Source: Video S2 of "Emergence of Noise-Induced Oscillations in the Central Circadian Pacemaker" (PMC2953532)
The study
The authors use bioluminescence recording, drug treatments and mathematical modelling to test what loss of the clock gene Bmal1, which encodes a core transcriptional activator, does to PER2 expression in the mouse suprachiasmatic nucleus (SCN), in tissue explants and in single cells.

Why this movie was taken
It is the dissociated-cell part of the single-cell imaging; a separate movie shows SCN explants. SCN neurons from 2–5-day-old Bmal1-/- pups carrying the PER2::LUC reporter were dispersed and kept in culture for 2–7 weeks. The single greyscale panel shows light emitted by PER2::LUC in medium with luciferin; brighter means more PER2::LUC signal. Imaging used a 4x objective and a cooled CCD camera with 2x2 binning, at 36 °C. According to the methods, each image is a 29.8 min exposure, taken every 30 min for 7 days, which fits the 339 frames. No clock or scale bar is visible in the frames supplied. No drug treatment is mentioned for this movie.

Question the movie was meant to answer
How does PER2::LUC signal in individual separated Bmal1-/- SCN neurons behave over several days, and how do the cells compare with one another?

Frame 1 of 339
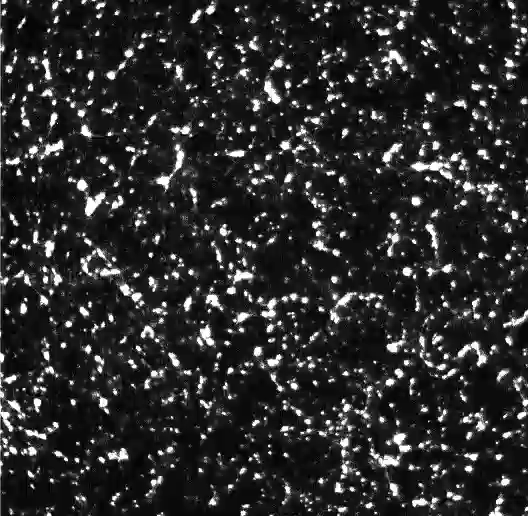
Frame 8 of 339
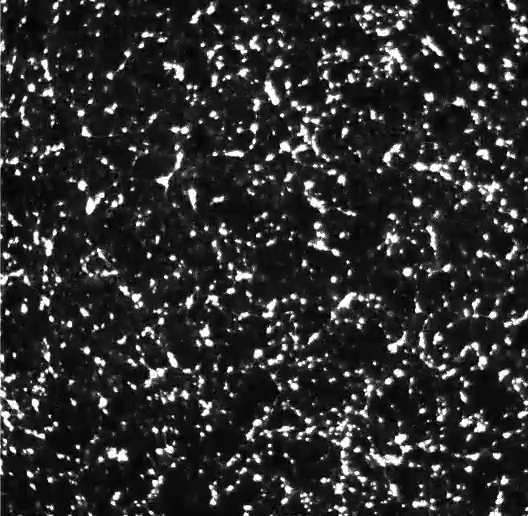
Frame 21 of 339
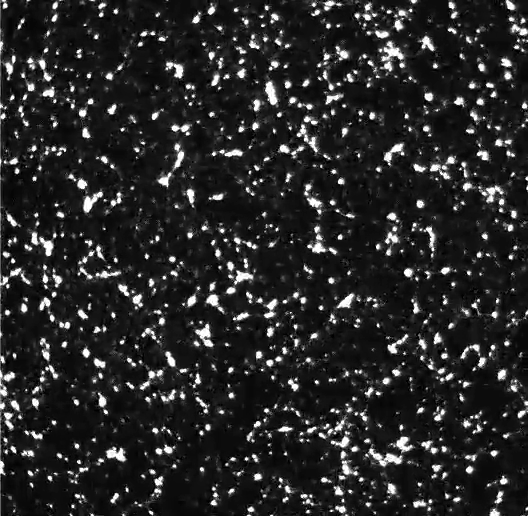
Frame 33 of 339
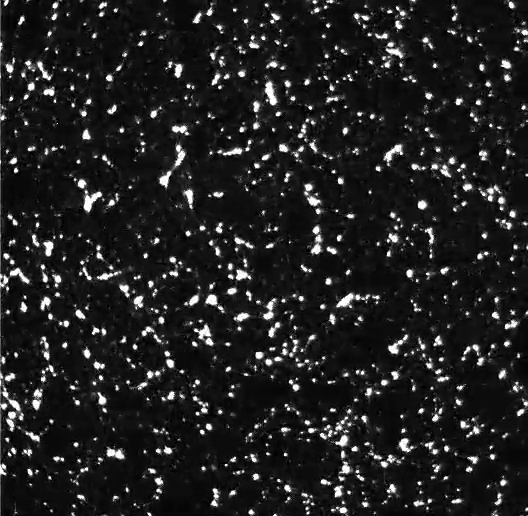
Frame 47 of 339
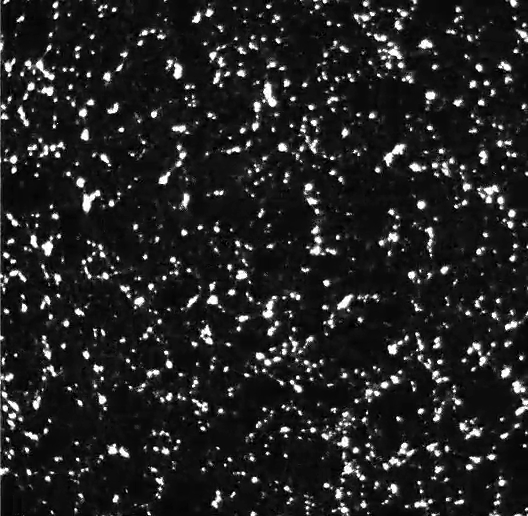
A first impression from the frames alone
Separated Bmal1-/- neurons share one fall and rebound of PER2::LUC, with crests about a day apart, then lose it. Seen: signal is widespread and strong in frames 1-10, sparser in frames 29-39, and recovered in many of the same places by frames 58-68. Earlier notes measured maxima about 26 h apart and a low near 18 h in every region. Established: in wild-type cells the daily loop depends on CLOCK-BMAL1, and medium change can induce Per2 through cAMP/CREB. Inference: a shared trigger may have excited one turn of a heavily damped, BMAL1-independent response. If so, cells called arrhythmic may still have a resonant delay near a day that noise alone cannot keep in phase. Luciferin equilibration or a temperature step could explain part of it, but simple substrate loss would not give the rebound.

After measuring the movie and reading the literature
Clock-gene-less brain cells share one early swing
In one dish of separated mouse clock neurons lacking Bmal1, many cells dim together about 18 hours into recording and brighten again by about 29 hours before drifting apart, a swing the source paper plots but does not discuss.

The tests that would settle the cause cannot be run here: there is no constitutive luciferase, no second medium change and no drug on this dispersed dish. The swing is seen; its trigger and mechanism are inferred.

In one culture of separated Bmal1-null clock-centre cells, the brightness of 338 persistent tracked spots crests at frame 7, falls to 0.80 by frame 36 and rises 16% to frame 59, so the crests lie about 26 h apart. Sixty-seven percent fall and rise; 10% do the opposite. Deep dips occur in 33% of spots, against 3-6.5% in later windows. Drift and blur do not explain it. It is not universal: one of nine regions lacks the rebound at frame 57, and the 59 spots unsaturated at frame 58 show fall and rise in only 49%, with no mean rebound. Pairwise correlation falls from 0.20 to almost none within about three days, after a weak third bump.

Fresh medium was added just before imaging, and the authors say medium changes can stimulate transcription, presumably through CRE. The slice movie crests at the same time but keeps cycling. The closest match is in the paper's own supplement: Bmal1-null slices changed into bicuculline or pertussis toxin show a spike, a half-day dip, a rebound at about a day and then no rhythm, in four of four traces. After tetrodotoxin, MDL or H-89, the spike is followed by no obvious rebound. A damped response needing firing and cAMP fits both sets, but these are drugged slices, not separated cells.

Does the turn live in each cell, or need neighbours? I first measured a deeper dip in crowded places. With local background removed and brightness and saturation controlled, crowding does not matter: 53% of 49 sparse spots swing, against 51% of 211 crowded ones. Dip depth does remain correlated between spots 15-25 px apart, and not in later windows. That could mean local communication, cell patches or processes of the same cell. I cannot tell.

The swing is already in Figure 2E, as the average of 40 cells, with a low at about 18-19 h and near-full recovery. The caption says no coordinated rhythm, and the passages I read do not discuss it. The authors dropped only the first 12 h from spectral analysis because of initial transients. What I add is a count and a later-window test, so the finding is real but mostly ordinary.

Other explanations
1. Residual coupling makes the rebound. For: TTX, MDL and H-89 traces lack it; simulated restoration of coupling gives a spike, undershoot and recovery; dip depth is shared at 15-25 px. Against: crowding makes no difference, and sparse spots swing as often (53% of 49 against 51% of 211); bicuculline and pertussis toxin, used as uncouplers, leave a rebound in 4 of 4 slices. About 35%.
2. Cell-intrinsic damped feedback. For: same sparse spots and the 4 of 4 bicuculline/pertussis slices; 20% BMAL deterministic model damps, but the 10% one, taken as the mutant, is flat. Against: TTX and cAMP-block traces. About 35%.
3. Luciferin, oxygen, temperature or focus transient. For: starts with imaging; background also falls; no constitutive control. Against: low/first-crest ratio spans 0.39-1.16 (5th-95th percentile), 10% of spots move oppositely, and there is no blur or drift. About 20% as main cause.
4. Non-neuronal cells or processes reacting to loss of 5% serum: fuzzy elongated structures fade from frame 8 to 36. May add to the fall; cell type not identified. About 10%.
5. Noise: 33% deep dips against 3-6.5% later. About 1%.

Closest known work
PMC2953532 (opened): same dispersed experiment, swing plotted in Fig 2E; comparable spike, dip and rebound in Bmal1-/- slices in Fig S6C,D. Left as new: only the spot-level count, the later-window test and pointing out that the swing exists.
PMC2776301 (opened, passages): models SCN cells and fibroblasts, including clock mutants, as damped noisy oscillators; passages do not treat Bmal1-null or a medium-triggered turn.
PMC9663716 (opened, passages): Bmal1-disrupted U2OS cells after dexamethasone show weak fluctuation at 0-0.02 ug/mL doxycycline and damped oscillation as BMAL1 is restored; other cells and stimulus.
PMC5562299 (opened, passages): Bmal1-/- SCN slices, stochastic PER2; no start transient discussed in the passages.
PMC4760943 (opened, passages): Clock-/- cells and tissues; first day of slice luminometry left out.
PMC6170461, PMC3479129 (abstracts only): medium exchange affects clock reporters in other genotypes.

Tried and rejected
Noise, drift, focus and codec steps as main cause, and uniform gain: rejected. Exact repeat in every region: not upheld. Crowding deepens the dip: first seen in a check, not upheld with controls; withdrawn. Spatial clustering beyond 60 px: not upheld. Coupling strictly needed for any rebound: opposed by Fig S6C,D. Phase-coherence curve in a check: distorted by detrending at its ends, not used.

